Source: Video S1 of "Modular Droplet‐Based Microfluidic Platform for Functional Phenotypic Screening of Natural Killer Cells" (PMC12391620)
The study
The authors build a microfluidic platform that places primary human natural killer (NK) cells together with K562 target cells (a human blood cancer line) in small water-in-oil droplets, follows killing by imaging, and sorts droplets by their contents.

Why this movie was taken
It documents the encapsulation step. Cell suspension and fluorinated oil with surfactant are pipetted into inlets on a PDMS chip, and negative pressure at the outlet pulls both through a flow-focusing junction. The planned average NK:target ratio is 1:2. High-speed camera, single greyscale view without fluorescence colours, so the two cell types are not marked by colour here. The printed clock runs from 0.000 to 0.311 s, about 1 ms per distinct frame; images appear to be duplicated in the file. No scale bar; the paper's chips are designed for droplets of roughly 65 or 80 µm diameter, and which chip is shown is not stated.

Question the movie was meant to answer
How do the cell suspension and oil behave at the junction, and how are cells distributed among the droplets?

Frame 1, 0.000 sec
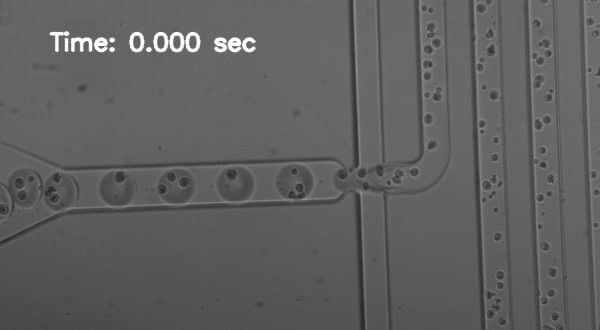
Natural killer cells and their K562 leukaemia targets are being divided into small private compartments, so that each later encounter can be scored separately. The mixed suspension travels along a folded channel to a junction where oil from two side channels squeezes the aqueous stream. Interfacial tension then helps pinch it into droplets, and surfactant keeps neighbours from fusing. Confinement raises the chance that an NK cell touches a target. Killing by perforin and granzymes is known to take minutes to hours, so this 0.3 s recording tests how the cells are shared out, not their cytotoxicity.

Droplet production is already running: cells crowd the neck of the aqueous stream at the junction, while finished, nearly round droplets sit spaced along the outlet and gather where it widens. Loading is uneven. In the close-up, one droplet holds three distinct cells, the next one obvious cell, and the third several, some clustered at its edge. Such variation is expected if cells arrive roughly at random, although clumps in the feed would broaden it. The larger round cells are probably K562 and the smaller ones NK cells, but size alone cannot establish identity, and the smallest specks may be debris. The planned 1:2 ratio is therefore an average, not the content of each droplet.

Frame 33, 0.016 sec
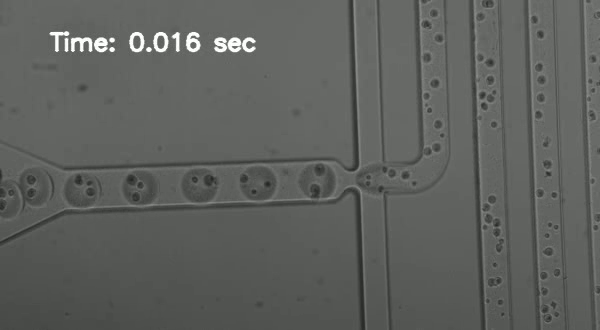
Cells are being committed to compartments by a repeating pinch-off cycle. At the start the aqueous stream, with cells in it, fills the neck of the junction; now its blunt, cell-carrying tip sits just upstream, and a freshly separated droplet lies beyond. The two dozen or so droplets made so far carry one to about six bodies, with a mean near three. Droplets with one or two obvious cells have the same diameter as those with four or more, so oil flow and junction geometry set volume, not the cells. Each droplet crosses the outlet in about 3 ms, moving roughly one and a half spacings per millisecond, so the same droplet can be recognised by its contents in three or four successive views.

The larger cells span about a quarter of a droplet. If droplets are 65–80 µm, that means roughly 16–20 µm, which supports K562, with the smaller cells fitting NK. Some droplets appear to hold only large cells, and one mainly a small cell; such mismatched loads probably could not report killing. Cells touching inside droplets may simply be packed together or have arrived as clumps, so contact is not yet target recognition.

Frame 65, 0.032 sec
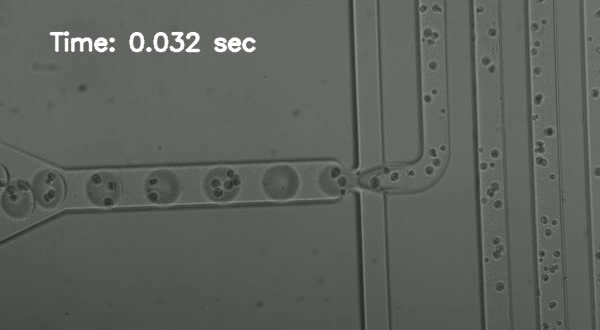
The junction keeps dividing the suspension into droplets of similar volume, but each receives whichever cells reach the neck during its filling. The extremes now sit side by side: one droplet has no obvious cell, while the next along the outlet holds five or six, mostly huddled together. With the roughly three cells per droplet typical here, random arrival alone would leave about one in twenty empty, so a single blank needs no special cause. Small clumps in the feed channel could add to the spread by delivering several cells at once and leaving gaps behind them.

The droplet now emerging carries cells at its rear, beside the orifice, so pinch-off timing probably decides whether the last cells join it or the next one. Cells beyond the constriction still look round and intact, with no obvious rupture, though this view cannot establish viability. An empty droplet reports nothing about killing; a crowded one may contain several NK cells or targets, blurring which cell did what.

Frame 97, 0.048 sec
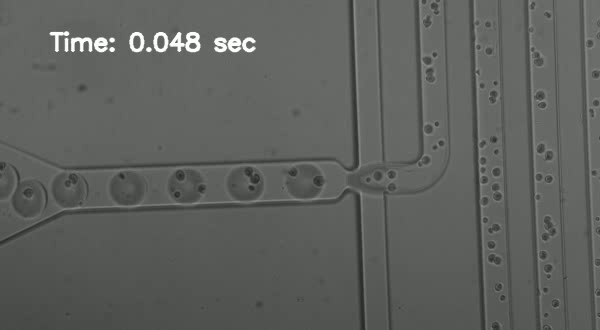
The junction is turning the suspension into droplets at roughly 1,500 per second. Contents provide a tag: the empty droplet and its crowded neighbour reappear together three droplet spacings downstream about 2 ms later, and a droplet with one small cell near its edge later advances by the same amount. About two dozen were therefore made in this interval.

Loads again vary widely, from one small cell to about seven cells in one droplet at 0.041 s. That droplet is followed by one with a single cell and then by two with about six each, so a crowded stretch of feed is still shared unevenly. With a mean near three, random arrival predicts seven or more in about 3% of droplets, so one such case among two dozen needs no clumping. Cells in the crowded droplet are also partly spread out, which argues against a single tight clump.

The pinched-back tip holds several cells for the next droplets. Each cell crosses the orifice in about a millisecond or less, too briefly for an immune response to shape its partners.

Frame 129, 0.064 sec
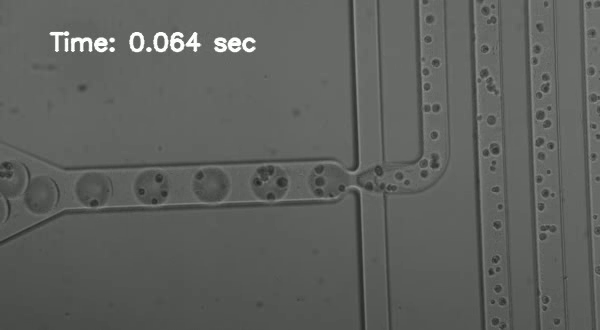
Cell loading follows what the feed delivers a few milliseconds earlier. When the bend upstream of the junction carries few cells, at about 0.054 s, two of the next droplets receive only one and two. Once cells crowd the bend, droplets with about three follow, and then three in a row with about six or seven by 0.059 s. Another empty droplet then forms and advances three spacings by 0.064 s, so production still runs at about 1,500 per second.

Adjacent loads now run about zero, one, four, one, seven and five. With a mean between three and four, random arrival would give one or two droplets of seven or more among two dozen, and about three are seen here, so the touching pairs in the feed may add a little but are not needed.

Cells also shift position inside droplets over about 2 ms, probably because wall drag stirs the liquid; this is too fast for crawling. Such mixing may help partners meet, but lasting contact requires adhesion. Single-cell droplets cannot report killing, though those with a lone K562 could show background death.

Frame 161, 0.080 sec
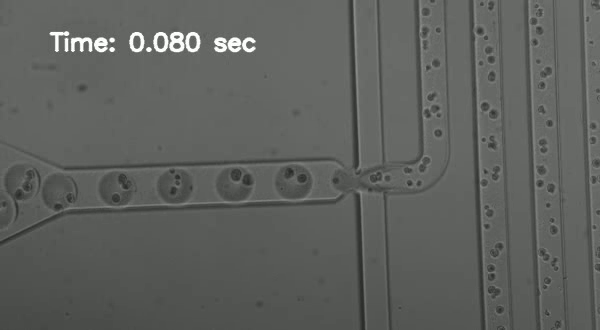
The droplets now show that the right number of cells does not guarantee the right mix. Four successive droplets carry roughly five to seven cells near 0.066 s, while the latest four carry about two to four. Such a heavy stretch is about what independent random loads would produce now and then, so it does not by itself show a denser patch of feed. Neighbouring droplets differ in type: one holds about four small cells, probably NK cells or partly debris, while the next holds two touching large cells, probably K562. Neither could clearly report killing. If one NK cell and two targets arrived independently per droplet on average, only about 55% of droplets would contain both types, and about 10% exactly 1:2.

In one three-cell droplet, between 0.078 and 0.080 s, two cells stay together while the third shifts position. They may be a doublet from the feed, but differing focus means they could simply overlap.

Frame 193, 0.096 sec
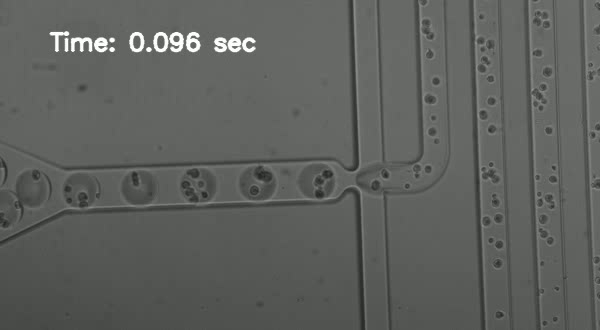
A gap in the feed has just passed through the junction as a run of sparsely filled droplets. At 0.086 s the bend is almost free of cells; by 0.090 s four successive droplets hold about two, two, one and one, and then a five-cell droplet follows as dense feed reaches the neck. Loads later recover to about eight, four and five. Volume barely changes, so cell supply, not droplet size, sets the load. The gap need not mean clumping: random arrival also makes gaps, and four droplets averaging three cells would total six or fewer about 5% of the time.

Better evidence for clumping is a grape-like cluster that enters one droplet and stays together over three spacings. Its grains look smaller than most cells, so it may be debris or a dying cell rather than an NK–target conjugate. A dark pair also stays together from 0.094 to 0.096 s, probably having entered attached, though overlap is possible.

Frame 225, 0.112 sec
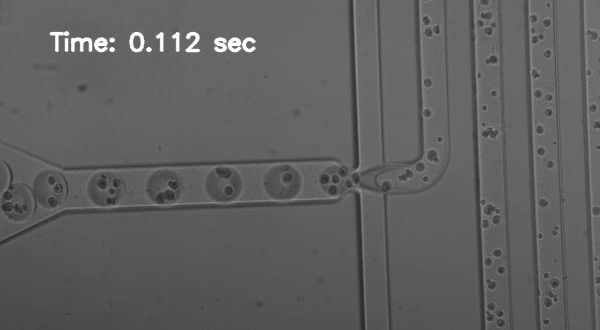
The junction has settled into more even loading, and most of the droplets seen between 0.102 and 0.106 s carry about two to four cells. None is clearly empty. With a mean near three or four, random arrival predicts zero or one blank among the roughly two dozen made here, so this stretch gives no sign of clumping. Spread returns by 0.112 s, when a one-cell droplet is followed directly by one filling with about five or six, its last cells still in the orifice. The next pinch probably decides which droplet gets them.

Useful mixtures also form: at 0.106 s one droplet holds three larger cells and one smaller, plausibly targets with one NK cell. Its cells have already been rearranged since it emerged about 2 ms earlier, again fitting internal flow. Cells still look round and intact after the constriction, so there is no visible mechanical rupture, though subtler stress would not show.

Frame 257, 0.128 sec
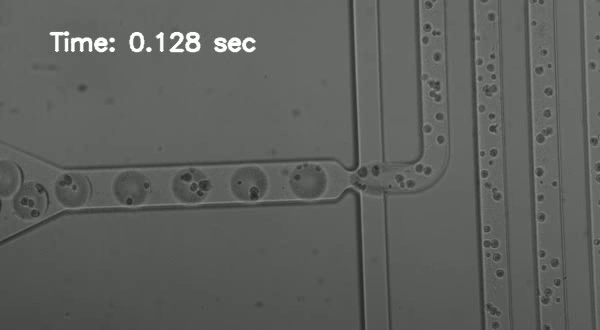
The last cells caught in the orifice at 0.112 s joined the droplet ahead of them. That droplet, three spacings along by 0.114 s behind its one-cell neighbour, carries about seven cells, more than the five or six I counted while it filled. Cells hanging back at pinch-off can therefore tip a load upward. The same rule rescues a droplet that looks empty while still attached at 0.114 s: a cell waiting at the orifice joins it, and by 0.115 s it holds one large cell.

A truly blank droplet does form by 0.116 s and is still blank at 0.117 s. Between 0.122 and 0.128 s a few loads of one to three obvious cells are mixed with crowded ones.

Composition splits too. The newest droplet at 0.128 s holds only about four small bodies along its edge, each about an eighth of the droplet's width. That would be roughly 8–10 µm, which fits NK cells, although debris cannot be excluded. Without a target, such a droplet could show only NK survival. Just downstream, a dark, grainy clump shares a droplet with one small body; it could be overlapping cells, a doublet or a dying cell. Contact formed in the feed would not show target recognition.

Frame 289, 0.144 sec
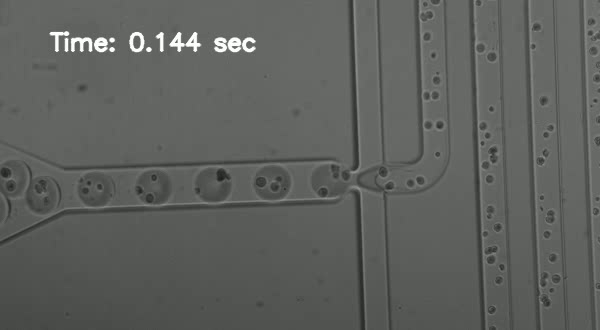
Preformed clumps remain a recurring minority among otherwise ordinary loads. At 0.144 s a dark, irregular cluster shares a droplet with one small body, much like the pairing at 0.128 s, but in a droplet made roughly two dozen cycles later. It could be overlapping or aggregated cells, a dying cell, or an NK–target conjugate. Because NK cells and targets enter premixed, some may already have bound in the inlet, so encapsulation may not be their true first contact. A cell already dying at entry could also later be mistaken for a kill, making a viability image at the start important.

Most other droplets carry about two to six bodies, and no run of blanks appears, which fits random arrival with occasional clumps. Loads still follow the feed: the bend thins at 0.136 s, and the newest droplets at 0.138 s hold about two or three cells. The bend is sparse again at 0.144 s, so lighter loads should follow.

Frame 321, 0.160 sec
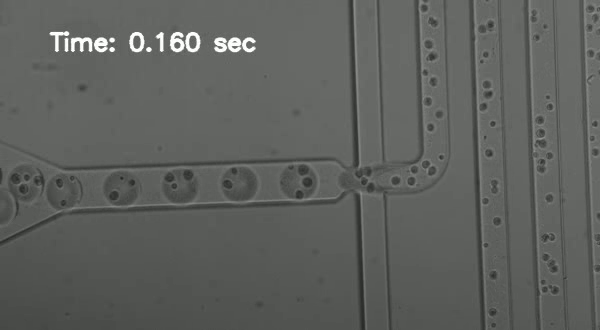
The prediction holds: after the bend thinned at 0.144 s, the newest droplets at 0.146 s carry about two or three obvious cells, and the one then filling closes with only one large cell and a speck. Loads recover quickly, with a six-cell droplet by 0.150 s. Counting roughly twenty droplets across the interval gives a mean near three, with no clearly empty completed droplet and a range of about one to six. That spread is no wider than random arrival predicts, so clumping is probably not dominating the loading, although overlapping cells could hide some counts.

Touching still occurs: at 0.152 s a round cell lies against an irregular cluster, too early to call a synapse.

A droplet made by 0.158 s holds one large and two small bodies, plausibly one K562 with two NK cells, reversing the planned ratio. By 0.160 s its large cell has shifted within the droplet, again fitting internal flow. Cells now crowd the neck and bend, so heavier loads should follow.

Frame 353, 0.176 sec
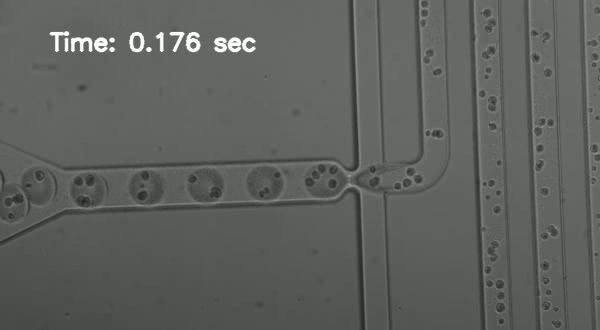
The crowded neck delivered only moderately heavier loads, about three to five cells per droplet at 0.162 s. The range soon widened again: a one-cell droplet at 0.166 s is followed directly by one with four or five, and a six-cell droplet emerges at 0.176 s.

Cell condition also varies. A pale, ringed cell, unlike its dark neighbours, comes down the final feed leg at 0.162 s, reaches the neck at 0.165 s and sits in a droplet by 0.166 s. A second pale cell, touching a dark one, follows into the next droplet by 0.167 s. Both looked pale well before the constriction, so the orifice did not make them so. They may be dying, leaky cells; riding at another depth could also change their look, but the first keeps its ring through the bend and into the droplet, which makes a passing focus change less likely.

Touching pairs and small clumps recur at 0.170, 0.174 and 0.176 s. Some could be newly divided K562 daughters still together, as well as aggregates or NK–target conjugates, and contact alone cannot separate these. Another touching pair is approaching the bend, with few cells around it, so lighter loads should follow once those now at the neck pass.

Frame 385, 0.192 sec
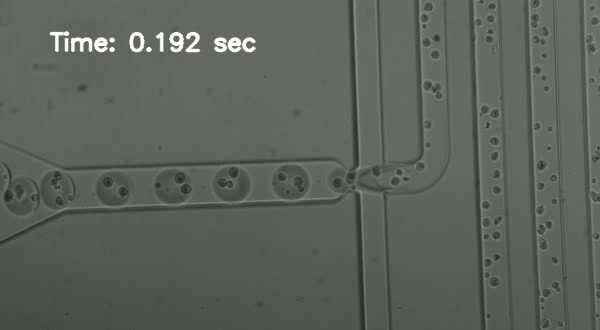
Droplet loads follow the feed again: after the thin stretch seen at 0.176 s, the newest droplets at 0.178 s carry only two or three cells. Cells return to the bend by 0.182 s, yet a droplet with just two small bodies forms at 0.184–0.186 s, followed directly by droplets with about four and six. Supply therefore fluctuates even between neighbouring droplets, as random arrival allows.

Late cells matter too. The droplet filling at 0.190 s looks blank with cells waiting behind it, but no blank remains among those following at 0.192 s, so it probably gained cells before pinch-off.

One droplet at 0.192 s holds two large bodies and one small, plausibly the planned two K562 and one NK cell. The next holds one larger and two smaller touching bodies, perhaps the reverse. The bend is now sparse, with a small clump upstream, so a light spell should precede a heavier load.

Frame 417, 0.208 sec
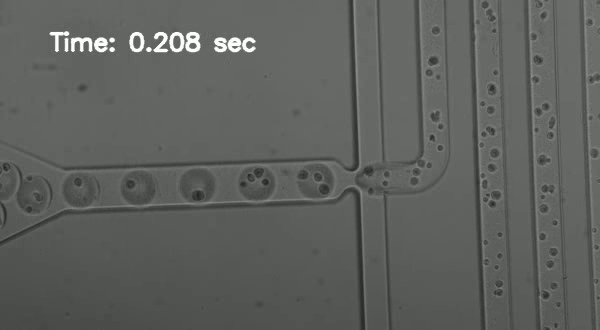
The feed gap predicted at 0.192 s does arrive, but with crowded droplets inside it. Two successive droplets by 0.195 s carry one cell each, the next two about five and four, and the following two by 0.198 s one each again, before a five-body load that includes a touching group. A seven-body droplet at 0.204 s then sits directly behind a single-cell one. At 0.206–0.208 s two more neighbours hold one cell each, and the droplet behind them holds only a touching pair, probably a doublet, before loads of about four and three.

In all, about eight of some two dozen droplets here carry a single cell. If the mean is three, random arrival gives about 20% of droplets one cell or none, or about five, so the excess is within chance and clumping is not required. Such droplets cannot pair an NK cell with a target; raising cell density would rescue some but create more multi-cell droplets.

One lone cell moves inward from the droplet edge between 0.206 and 0.208 s. Without visible neighbours to push it, internal flow is the likely cause. Cells again occupy the neck and bend, so moderate loads should follow.

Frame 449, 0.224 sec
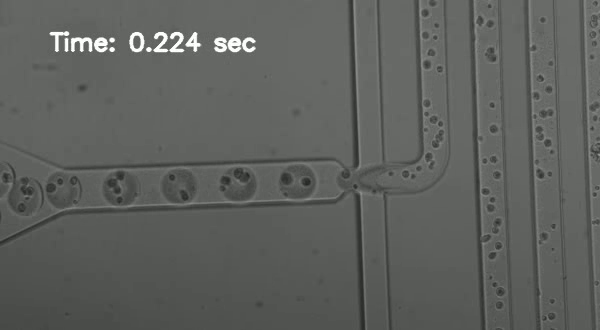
The feed delivers the moderate-to-heavy loads expected, then thins again. At 0.210 s the outlet holds droplets with roughly three to six bodies, while the bend upstream is sparse and carries a touching pair. By 0.214 s one droplet carries a compact group of about three cells plus a separate small cell, the next a single small cell, and the one now leaving the orifice several cells with a dark, rod-shaped body. The group could be a feed aggregate, dividing K562 cells or overlap; the rod is probably debris.

From 0.216 to 0.222 s most loads are about two to five, with no clear blank. At 0.224 s the newest three hold about two, five or six, then two obvious bodies.

In other microfluidic systems, inertial forces in straight or curved channels can line cells up at regular spacing and beat random loading (PMC8383763). Here cells lie scattered across the width of the straight feed channels and come in pairs and gaps, so no strict single file forms, although weaker spacing between cells cannot be excluded. Few cells now occupy the neck but many crowd the bend, so a light load should precede heavier ones.

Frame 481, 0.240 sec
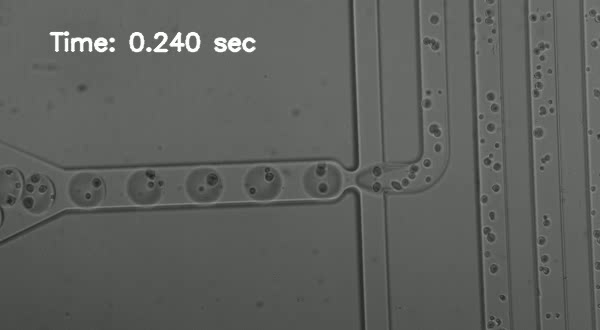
The feed is carrying at least one ready-made aggregate toward the junction. From 0.236 to 0.239 s a grainy, grape-like clump, wider than any single cell nearby, travels along a straight feed channel, well upstream of the constriction. It keeps its outline, so it is one body rather than cells passing by chance. This supports my earlier view that the grape-like cluster seen in a droplet came in already formed. It may be a dying, blebbing cell, debris, or cells stuck together by DNA from dead cells, a known problem in cell suspensions.

Most droplets are still ordinary. The first completed carry about three, four and four bodies, so the predicted light load hardly appears, and one with about seven spread-out bodies follows by 0.227 s. A clearer dip comes by 0.230 s, when a droplet with six or seven is followed by ones with about two and one. Loads return to five or six by 0.234 s, with no clear blank.

At 0.240 s one droplet holds a large cell touching a smaller one, plus another small body. K562 cells lack the surface HLA class I that restrains NK cells (PMC6352444), which makes them ready targets, but contact cannot show recognition here. Cells crowd the neck, so heavier loads should follow.

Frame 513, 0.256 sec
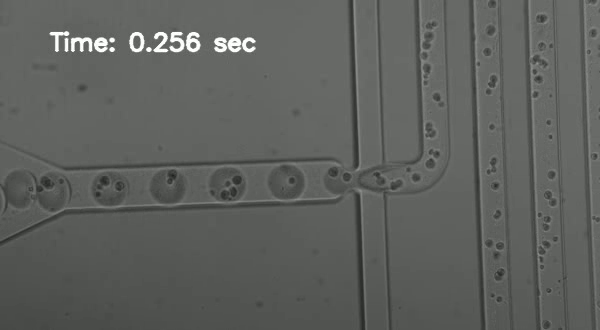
The feed is carrying a large aggregate toward the junction, with an almost cell-free stretch behind it. At 0.248 s a wedge-shaped, grainy mass, about half a droplet wide, enters view in the straight channel beside the final leg, and by 0.250 s it has moved nearly four droplet diameters along it. It roughly holds its shape in flow, so its parts are stuck together. Cells crowd just ahead of it and few follow directly behind. It is probably the clump seen at 0.236–0.239 s, one fold further on, since that left view about 9 ms earlier. It could be debris or cells bound by DNA leaking from dead cells. It has left view and has not visibly reached the orifice, where it might narrow the neck or fill one droplet with uninterpretable contents.

Individual cells still load unevenly. The crowded neck yields droplets of about five bodies at 0.241–0.242 s. Sparse feed later gives three light droplets in a row by 0.253 s: the first two each hold one large cell, with at most a tiny body beside it, and the third about two small bodies. By 0.256 s neighbours hold about five, two, six and one, so paired and unpaired compartments form side by side. A chain of touching cells now occupies the final leg, so heavier loads should follow.

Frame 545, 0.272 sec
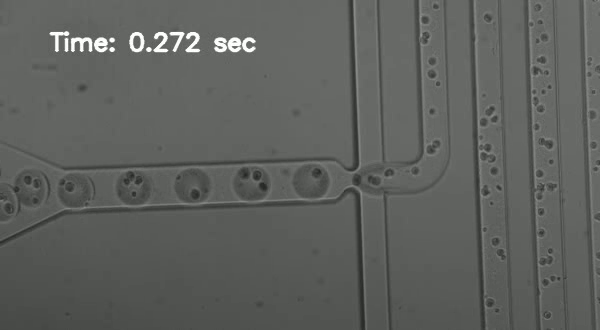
At least one large feed aggregate has now passed through the junction without visibly blocking it, and the cell-free stretch behind it has followed. A grape-like mass about half a droplet wide, probably the one seen at 0.250 s, reaches the final leg at 0.261–0.262 s and begins to loosen into separate grains in the bend at 0.263 s; the neck fills with small bodies at 0.264 s. By 0.265 s one droplet of ordinary size holds roughly ten small bodies in loose groups. Flow through the bend and orifice probably pulled the mass apart, so it was weaker than its steady shape suggested. The bodies could be small cells, perhaps NK cells, or debris; that droplet could hardly be scored for individual killing.

The next droplet looks almost blank, with one tiny body at its rim. A five-body droplet follows, and then, as the neck and bend empty at 0.266 s, two successive blanks by 0.268 s. Blanks close behind an overloaded droplet are what an aggregate with a gap in its wake predicts, so clumping clearly matters here, though this is one event.

The chain seen at 0.256 s did deliver heavy loads, about five or six in neighbouring droplets at 0.258 s and about eight in one at 0.259 s. By 0.272 s ordinary loads of one to five have returned.

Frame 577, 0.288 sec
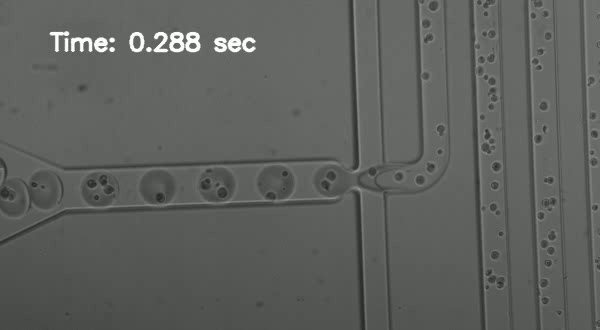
Neighbouring droplets first get alternately rich and poor shares of cells, then a steadier supply. From 0.272 to 0.274 s, seven successive droplets hold about four, one or two, four, one, four, one and four bodies. The pattern is probably chance, since it has gone by 0.278 s, when cells crowding the final leg at 0.274 s have filled four successive droplets with about four or five each.

No completed droplet is clearly blank in the droplets shown here. At 0.282 s one droplet holds about six separate cells, so a heavy load need not be a clump. This stretch fits random arrival, leaving the overloaded-then-blank event near 0.266 s as an exception.

Late entry decides one fate clearly: the droplet leaving the orifice at 0.286 s looks blank with a cell trailing behind, and three spacings on at 0.288 s it holds one cell, so it probably cannot report killing. The bend now carries spaced single cells, so moderate loads should follow.

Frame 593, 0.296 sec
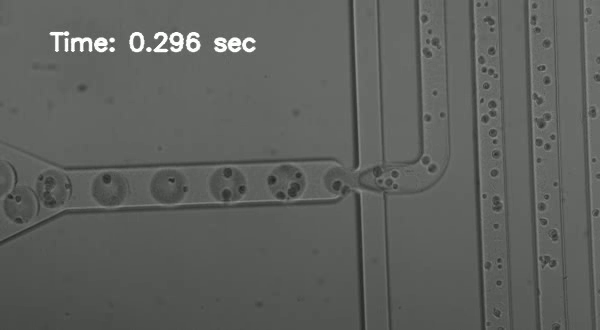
The junction shares even a crowded supply unequally between successive droplets. Roughly ten cells fill the neck and bend at 0.292 s, yet by 0.294 s a droplet with about seven is followed directly by one with a single large cell. My rule that loads follow the feed therefore does not hold for individual droplets; flow inside the pulsing tip probably holds some cells back.

Twelve successive droplets carry about 2, 2, 3, 1, 3, 1, 3, 7, 1, 2, 3 and 6 bodies, with a mean near three. That spread is not clearly wider than random arrival predicts, and the seven are mostly spread out rather than one tight clump. The three single-cell droplets cannot report killing. Two cells in the second droplet overlap into one dark body for a single view, a reminder that counts from one moment can be too low.

At 0.290 s one droplet holds two touching large bodies and a small one, plausibly the planned mix. They remain close at 0.292 s, perhaps a K562 doublet from the feed, though not evidence of NK recognition. The neck holds several cells but the bend few, so loads should soon lighten.

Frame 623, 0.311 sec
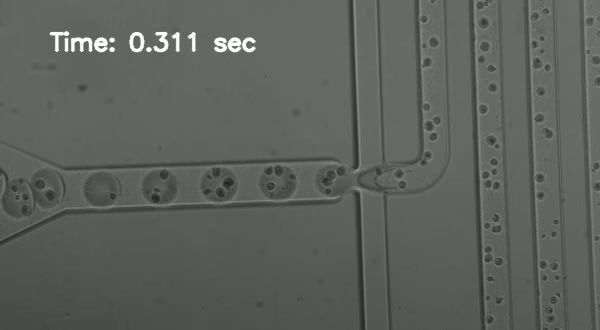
The junction ends the recording as it began, dividing cells unevenly among droplets of similar volume. As expected, loads lighten after 0.296 s: droplets with about three and five bodies are followed by one with two large cells. They then swing between about one and six, and no completed droplet seen here is clearly blank.

Droplets holding only two large cells appear at 0.298 s and as two neighbours at 0.305–0.306 s. If these are K562 alone, no killing can occur inside. At an independent average of one NK cell per droplet, about 37% would lack one. Two other droplets that look the same at 0.304 and 0.308 s reveal a further body a millisecond or so later as their cells rearrange. By contrast, a droplet at 0.301 s holds one large cell apart from two small touching bodies, perhaps a K562 cell and two NK cells not yet in contact. Its neighbour carries an irregular elongated cluster among separate cells, probably a feed aggregate.

At this rhythm the movie spans roughly 460 droplets. Only about five were clearly blank, whereas random arrival at three or more cells per droplet would leave about 16–23, so sharing is somewhat more even than chance; perhaps cells crowd one another apart in the narrow neck. Starting contents still vary widely, so each must be identified before its killing is judged; cytotoxicity itself is not shown.

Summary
The chip divides a premixed suspension of NK cells and K562 targets into small compartments so that each encounter can later be scored separately. Side streams of oil squeeze the aqueous stream, which pinches off into surfactant-stabilised droplets of similar volume at about 1,500 per second, or roughly 460 over the movie. Cells join whichever droplet is filling when they reach the orifice, and stragglers at pinch-off can change a load.

Production runs steadily from 0.000 to 0.311 s, with loads averaging slightly over three bodies. Blank and crowded droplets sit side by side at 0.032 s, sparse feed gives light loads near 0.090 and 0.195–0.208 s, and dense feed gives heavier ones, as at 0.058–0.066 s. Around 0.261–0.268 s a large aggregate passes the junction with a cell-free stretch behind it: one droplet takes about ten small bodies, and two blanks soon follow. Loads then return to about one to seven. Cells look intact after the constriction, but killing is far too slow to appear here.

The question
The movie answers the first half clearly: oil pinches the cell-laden stream into regular droplets without visible blocking or fusion in the outlet, and droplet diameter, which varies by only about 2%, hardly depends on cell content (0.000, 0.080, 0.160, 0.240 and 0.311 s).

It answers the second half partly. Cell number varies from none to about ten, with most droplets holding one to five. The spread is not wider than random arrival but somewhat narrower: only about five droplets are clearly blank, where 16–23 would be expected, and the variance of my counts is about 0.7 of their mean. Overlapping cells lower that variance and debris counted as cells could hide some blanks, so the narrowing is suggestive. A rich or poor droplet does not predict the next one, so drifting feed density is not a general cause; the aggregate at 0.261–0.268 s is the clear exception. In a comparable NK–K562 droplet system, loading matched random arrival closely (PMC8385055).

Isolated bodies in the feed fall into two size groups, the larger about 1.7 times the diameter of the smaller, with the smaller making up about two fifths. That fits two cell types, probably NK cells and K562, but small debris would add to the smaller group, so the 1:2 ratio cannot be verified. If independent arrival gave each droplet one NK cell and two targets on average, about 55% would contain both types.

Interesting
First, a grainy aggregate can be seen in three successive feed legs (0.236–0.239, 0.248–0.252 and 0.261–0.262 s), probably the same one, before it loosens at the bend and orifice (0.263–0.265 s). Cells crowd ahead of it and few follow, so it distorts several droplets. It could be dying cells, or cells stuck together by DNA from dead ones. I am confident it formed before the junction, but unsure what it is. Viability and DNA dyes, and DNase or filtration of the feed, would test this.

Second, some cells touch before or just after encapsulation (0.080, 0.224 and 0.290 s). They could be NK–target conjugates, K562 doublets or overlaps. Preformed conjugates would start the killing clock early. My confidence in conjugates is low; label each cell type, image the inlet, and compare immediate mixing with delayed or chilled mixing.

Third, two pale cells, one of them clearly ringed, come down the feed and enter neighbouring droplets (0.162–0.167 s). They were pale before the constriction, so the orifice did not cause it. They may be damaged or ride at another depth, so confidence in damage is low. Viability dye at droplet time zero, plus target-only and NK-only droplets, would separate prior damage, chip stress and killing.

